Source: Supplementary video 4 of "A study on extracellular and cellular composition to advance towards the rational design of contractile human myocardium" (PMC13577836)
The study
The authors build human cardiac tissues by casting cardiomyocytes and cardiac fibroblasts, both derived from human induced pluripotent stem cells (line ESi007-A), in a hydrogel around a printed polycaprolactone fibre scaffold with hexagonal pores. They compare two hydrogels, fibrin and gelatin-methacryloyl (GelMA), and different fibroblast proportions.

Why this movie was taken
To record the spontaneous behaviour of a tissue made with GelMA, as a counterpart to a fibrin one. Cardiomyocytes and fibroblasts were mixed 9:1; the scaffold has 35 layers (about 350 µm). It appears to be a single-panel transmitted-light view without fluorescent markers. The dark walls are taken to be the scaffold and the areas between them the cell-filled pores. Culture age, frame interval and scale are not stated; no clock or scale bar is printed.

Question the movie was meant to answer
Does the tissue move spontaneously, and if so, where, how often, and how does movement in different regions compare?

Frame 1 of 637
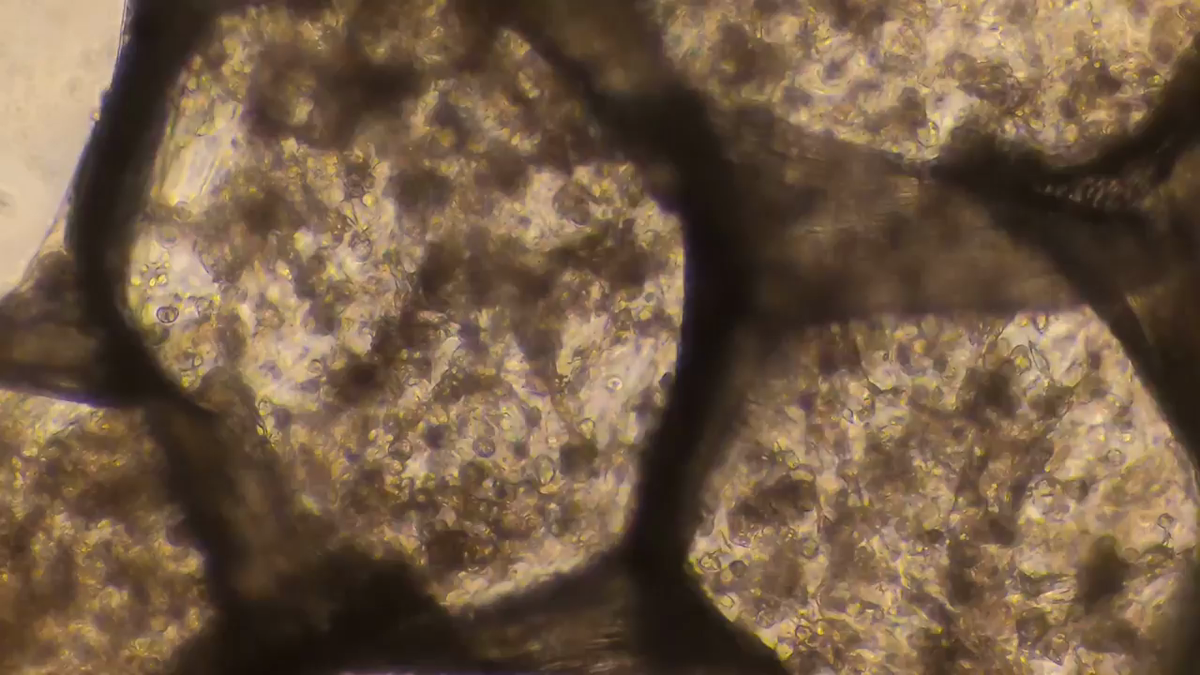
This engineered human heart tissue combines iPSC-derived cardiomyocytes and fibroblasts, seeded 9:1, in GelMA within a compliant polycaprolactone lattice. Immature iPSC-cardiomyocytes are known to pace themselves: membrane currents and calcium cycling depolarise the cell, calcium entry triggers further release from the sarcoplasmic reticulum, and sarcomeres shorten. Where gap junctions link neighbours, one excitation can sweep through many cells. Fibroblasts remodel matrix and can help transmit force. The movie asks whether such coupling extends across a pore, or between pores, or whether separate groups beat at their own rhythms.

At this moment cells fill the pores right up to the scaffold walls, so the tissue has not visibly pulled away from its frame. Many cells remain rounded and packed in a granular mass, with darker patches that are probably thicker clusters; a few spindle-shaped cells or strands lie near the walls and in a clearer corner of the right-hand pore. I see no broad, aligned muscle bundles. The covalently crosslinked GelMA may be limiting spreading, although a young culture or poor viability could look similar. Without markers, shape cannot separate cardiomyocytes from fibroblasts, and one still frame cannot reveal beating, so this is the reference for later displacement.

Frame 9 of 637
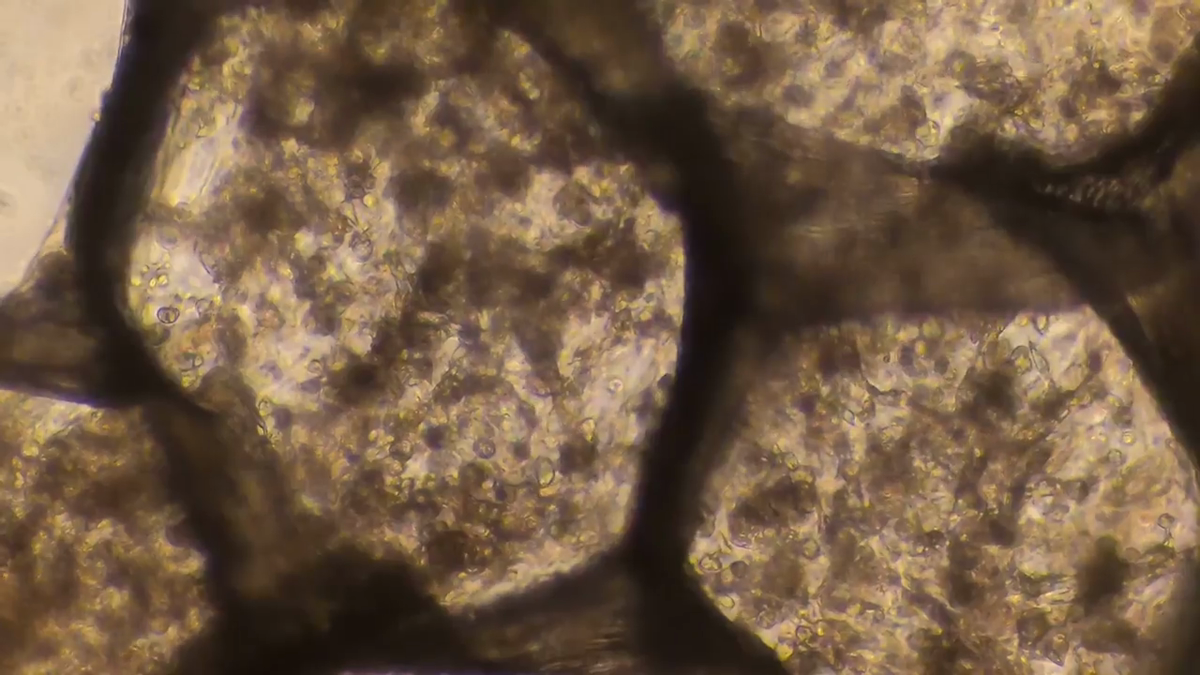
The tissue settles into rest here. Over about the first four frames the right-hand pore's dark cluster drifts slightly toward the shared wall and cells in the large pore ease by a similarly small amount, while the scaffold walls stay put. This could be the tail of a relaxation that began before the recording, although a poorly encoded first frame is also possible. From frame 7 to 9, recognisable rounded cells, dark clusters and the spindle-shaped cells beneath the connecting scaffold strut keep their positions relative to one another and to the walls.

A coordinated twitch strong enough to deform the gel should draw neighbouring cells together and then let them recoil. Its absence fits cardiomyocytes resting between beats, but equally cells that are not beating, or that shorten too weakly to strain the crosslinked GelMA visibly. Because the frame interval is unknown and eight frames may cover only a fraction of a second, this pause cannot yet establish a slow rhythm, weak coupling between pores or poor viability. It does provide a baseline against which a local twitch should stand out.

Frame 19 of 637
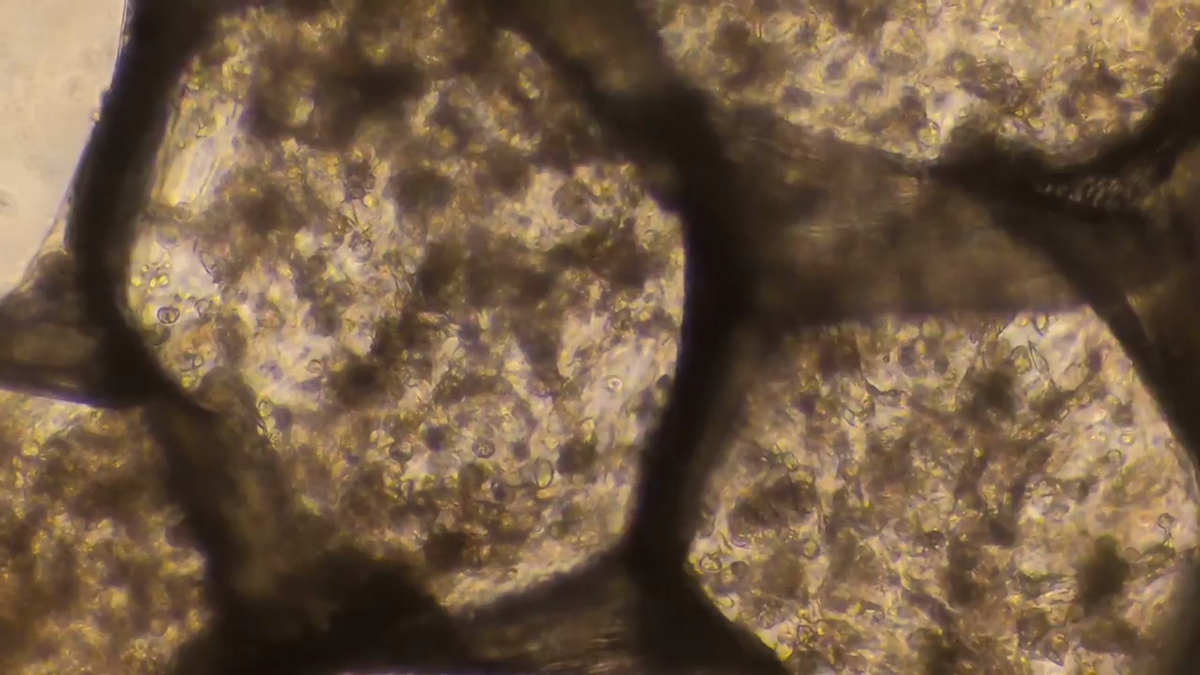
A small group of cells contracts on its own here, at the end of the large pore farthest from the strut. From about frame 15 to 19 its cells shift toward the dark cluster lodged against the wall: the oval, clear-centred cell moves in that direction, while the textured round cell a little nearer the strut hardly moves, so the spacing between them widens slightly. Cells elsewhere in the large pore and in the right-hand pore stay nearly still, and the scaffold walls do not move, which argues against a knock to the dish or a focus change.

Cells converging on one dark cluster fit a local cardiomyocyte aggregate shortening and dragging its neighbours through the GelMA. The movement covers less than half of the pore and does not spread while it is sampled. That suggests the excitation, if electrical, is confined to cells joined within the group, or that the gel between groups blocks spread; the movie shows no voltage or calcium to decide. The group has not let go by frame 19, so a slow passive shift is still possible. Most of the tissue remains at rest, and no beating rate or coupling between pores can yet be judged.

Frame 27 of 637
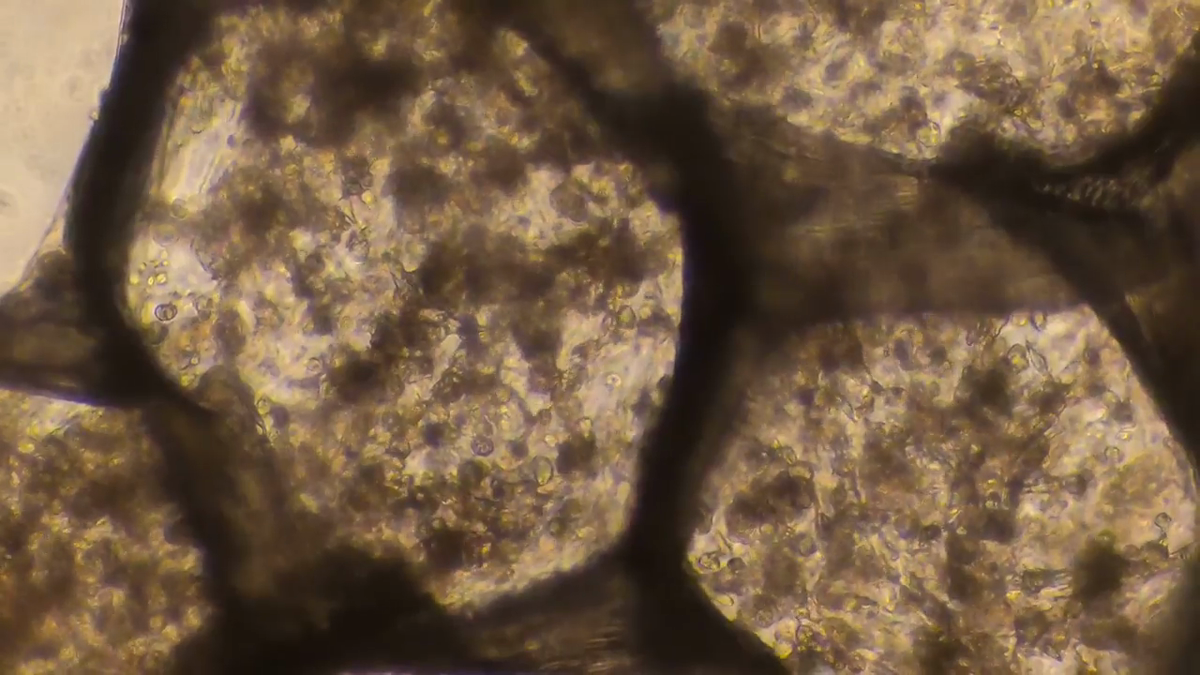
The tissue makes its first coordinated movement here, probably a spontaneous beat. After little change in most of the tissue through frame 23, cells in both full pores begin to move by about frame 25 and are well displaced by 27. In the right-hand pore, the dark cluster beneath the connecting strut moves mainly toward the strut and only slightly toward the shared wall, while the spindle-shaped cell beside it shifts less; cells nearer the shared wall move both ways about equally. In the large pore, cells shift along the shared wall in the same general direction, and the group at the far end reverses its earlier local shift. Some rounded cells and dark patches become sharper, so part of the displacement is probably along the viewing axis. The shared wall moves much less, but the strut itself has begun to shift the same way as the cells.

This uneven motion fits cardiomyocytes shortening and pulling passive neighbours, including any fibroblasts, through GelMA held by the scaffold. Both pores change in the same short interval, which could mean electrical coupling or one region mechanically tugging the other. A focus shift or a disturbance of the dish could mimic this, and no recoil is visible yet, so relaxation and repetition are needed to confirm a beat.

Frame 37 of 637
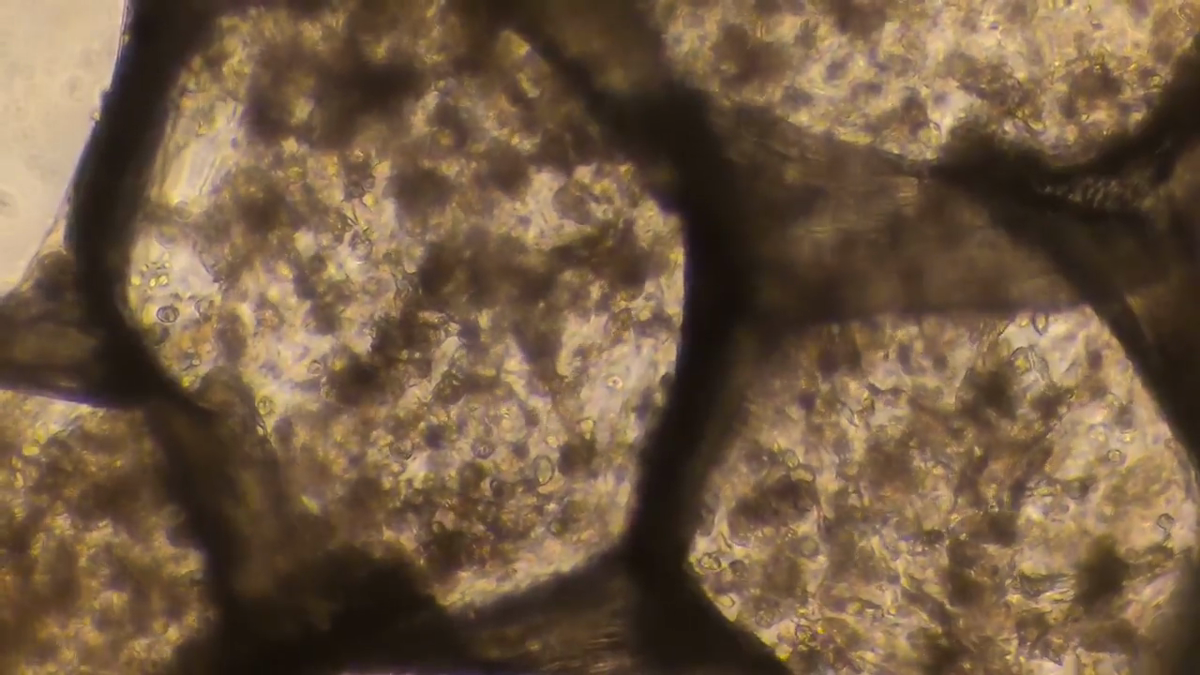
The tissue relaxes here, adding the recoil that the first movement lacked. Displacement peaks near frame 31 and is still large at 33; by 35-37 cells in the large pore have moved back along the shared wall toward the far end, where those farthest from the strut are still partly displaced. In the right-hand pore, the dark cluster moves back from the strut and swings briefly away from the shared wall before settling, so it does not retrace its outward path exactly. The strut, which had been pulled along with the cells by about half as much, also returns. The shared and outer walls barely move.

This reversal fits a beat better than one-way drift. In cardiomyocytes generally, calcium is pumped back into the sarcoplasmic reticulum or extruded, crossbridges detach, and the strained matrix springs back; here GelMA and scaffold probably supply that elastic recoil. The looping return could come from parts of the tissue letting go at slightly different times, or from viscous drag in the gel. Both pores relax at about the same time, but electrical coupling and mechanical pulling remain indistinguishable. A brief disturbance is still possible, so repetition is the next test.

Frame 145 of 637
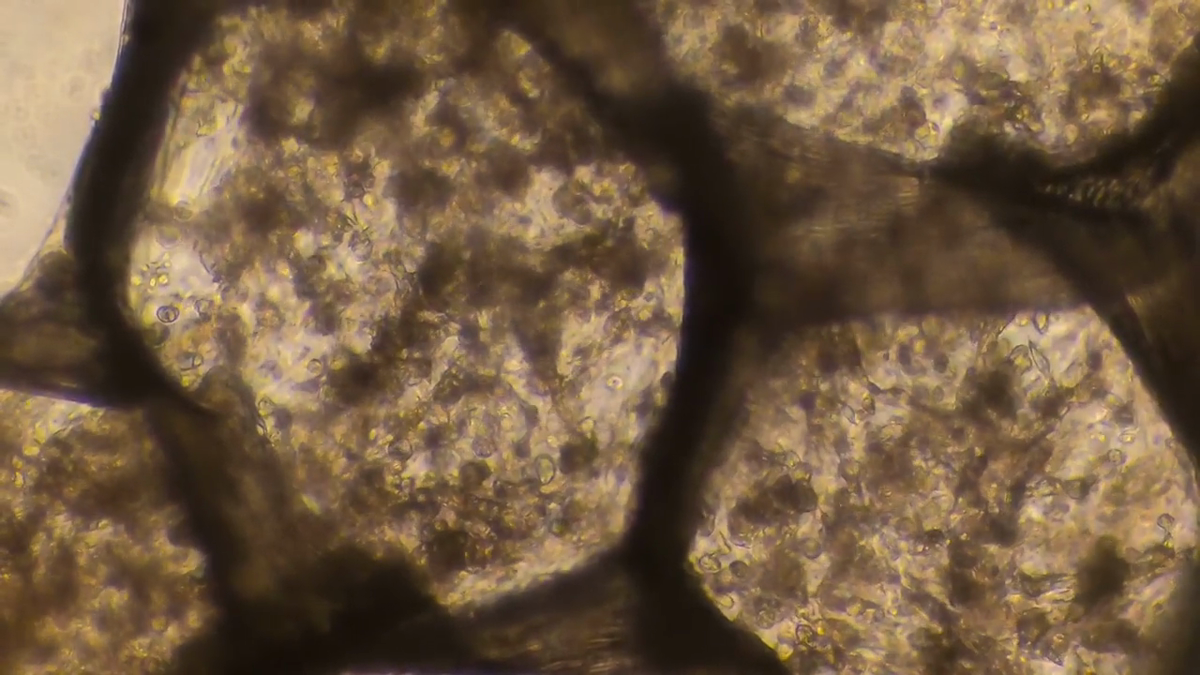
The tissue passes the repetition test: three further beats begin near frames 63, 98 and 133, each with the same quick displacement and recoil in both full pores. In the last, cells stay nearly still through 131, are displaced by 137, remain so at 141 and are largely back by 145. The cycle averages about 36 frames (38, then 35 and 35), which suggests a fairly regular pacemaker and makes a single knock to the dish unlikely; a rate in beats per minute needs the missing frame interval.

The pore across the strut does something different. Near frame 57, in a pause of the main rhythm, its cells contract toward the dark mass at the far end of the strut while both full pores stay still, and the same cells contract again around 143. That group therefore probably has its own slower pacemaker and is not captured by the main one. It shifts only slightly at each main beat, as if tugged passively through the strut.

The textured round cell blurs as the fourth beat displaces it but regained focus little by 145, though it stayed crisp during the first, so its depth does not follow the beat alone. Between beats, the pores remain filled and cells keep their neighbours, so I see no lasting compaction; GelMA and scaffold probably restore the shape elastically.

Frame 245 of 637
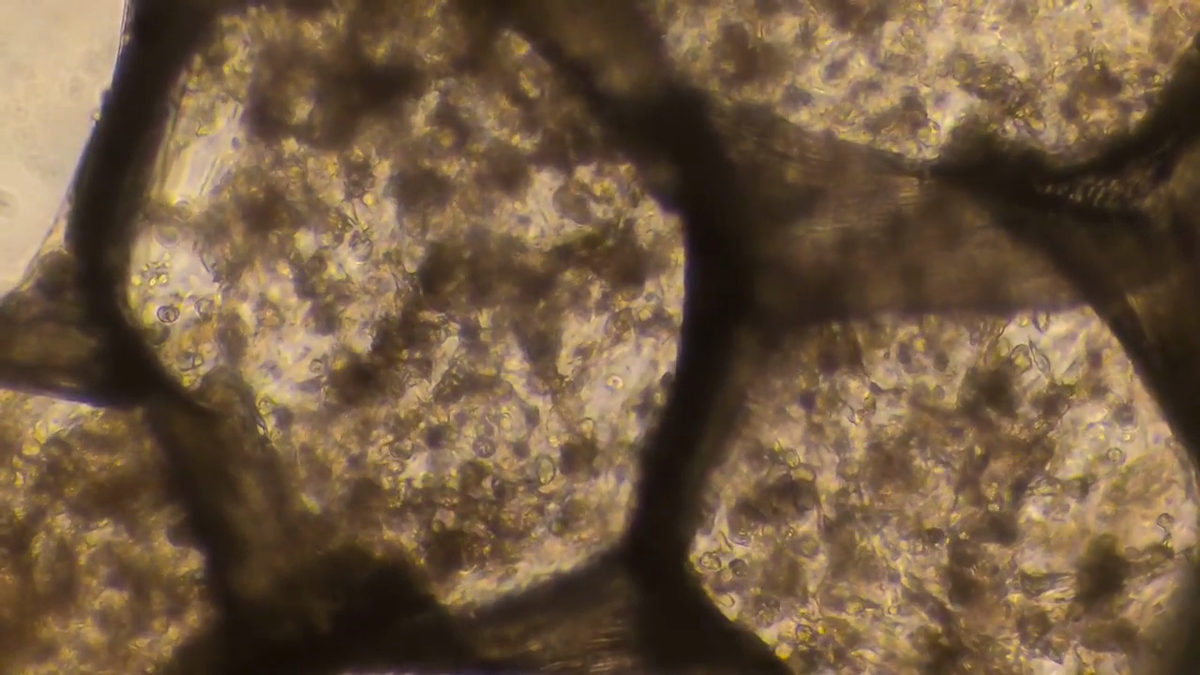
The tissue keeps up the same main beat, with no sign of its cardiomyocytes tiring: onsets near frames 168, 202 and 234 displace the cells as far as before. The last two cycles are short, about 34 and 32 frames against an earlier average of 36, so the pacemaker is regular but not clock-like. In the right-hand pore the cells are displaced at frame 209, recoil by about 213, stay nearly still through 231, are displaced again by 237-241 and are largely back by 245. Rest therefore outlasts contraction.

The right-hand pore also deforms in depth: a thin curved cell or strand below the strut is sharp at rest and fades during displacement, while the dark cluster shifts mainly toward the strut and swings away from the shared wall as it recoils. The spindle-shaped cells in the clear corner move less, probably because they are passive or held near the scaffold.

Two groups again contract outside this rhythm: the far end of the large pore near frame 193, and the pore across the strut near 227, both while most of the tissue rests. One pacemaker dominates the full pores, but these groups are probably driven by their own. Cells keep their neighbours and the pores stay filled, so repeated beats are absorbed without visible compaction.

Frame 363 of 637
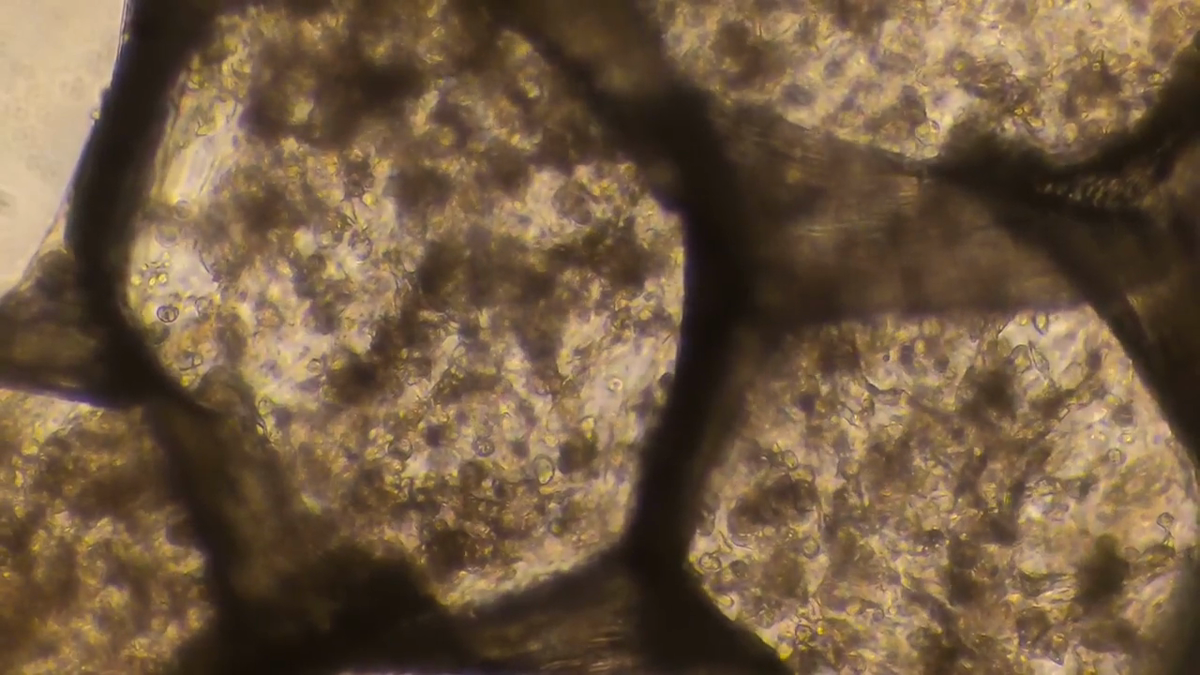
The tissue is still beating spontaneously, with main beats beginning near frames 272, 309 and 347. The two short cycles before frame 245 are followed by longer ones of about 37-38 frames, so the nine cycles since the first beat average just under 36. In the large pore, cells are displaced along the shared wall by 349, stay displaced at 353 and have largely recoiled by 359-363. The brief shift near 339 moves walls and cells together, so it is a disturbance of the dish or camera, not a beat.

Displacement and return each take about four frames in this beat. A clearly slower relaxation, common in cardiomyocytes because calcium is cleared more gradually than it is released, is therefore not resolved here; the stretched gel and scaffold may speed the recoil.

The group at the far end of the large pore contracts by itself again near frame 329, between main beats, pulling its neighbours toward the same dark cluster. It has recoiled before the beat at 347 carries it the other way.

At the beat's peak, a round cell near the shared wall gains a clear outline while the wall moves much less, so the gel again appears to move in depth within a nearly fixed frame. Cells return to the same neighbours and the pores stay filled, with no visible compaction since frame 245.

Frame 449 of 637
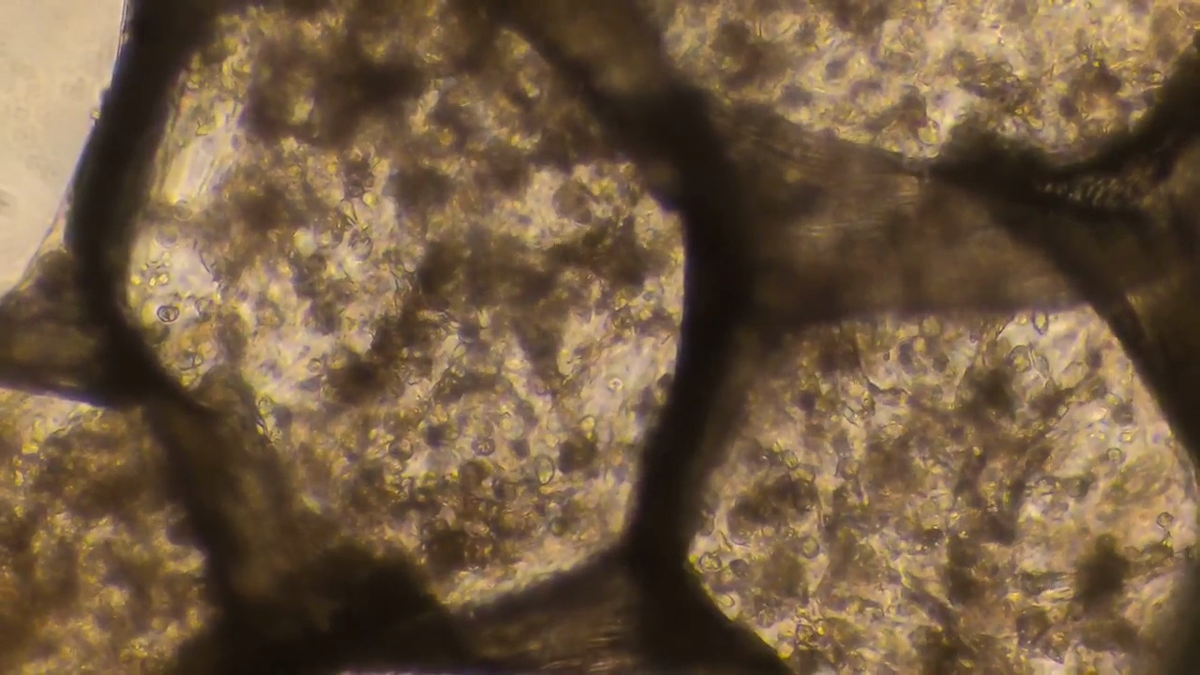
The tissue is still beating in a stable rhythm, and the current frame catches the very start of the next beat: cells in the right-hand pore are still at 447 and have just begun to move toward the strut at 449. Main beats before it began near frames 381 and 416; in the right-hand pore, cells are at rest at 413, displaced by 417, near full displacement at 421 and largely back by 427. Eleven cycles since the first beat average about 35.5 frames. The cells are displaced for about 10 frames at half height, so the tissue spends more than half of each cycle relaxed, consistent with steady pacemaking. A small shift near 435 carries walls and cells together and is probably a disturbance of the dish or camera.

The strand below the strut again fades at peak and sharpens on recoil, while the dark cluster moves toward the strut and swings away from the shared wall on its return. The same part of the gel is probably strained along the same path each beat.

The other groups keep their own timing: the pore across the strut contracts near 395, and the far end of the large pore starts to contract near 411, just before the main beat sweeps it the other way. Both recur about every 85 frames in places, which is not a whole number of main cycles. Cells regain their earlier positions and the pores stay filled.

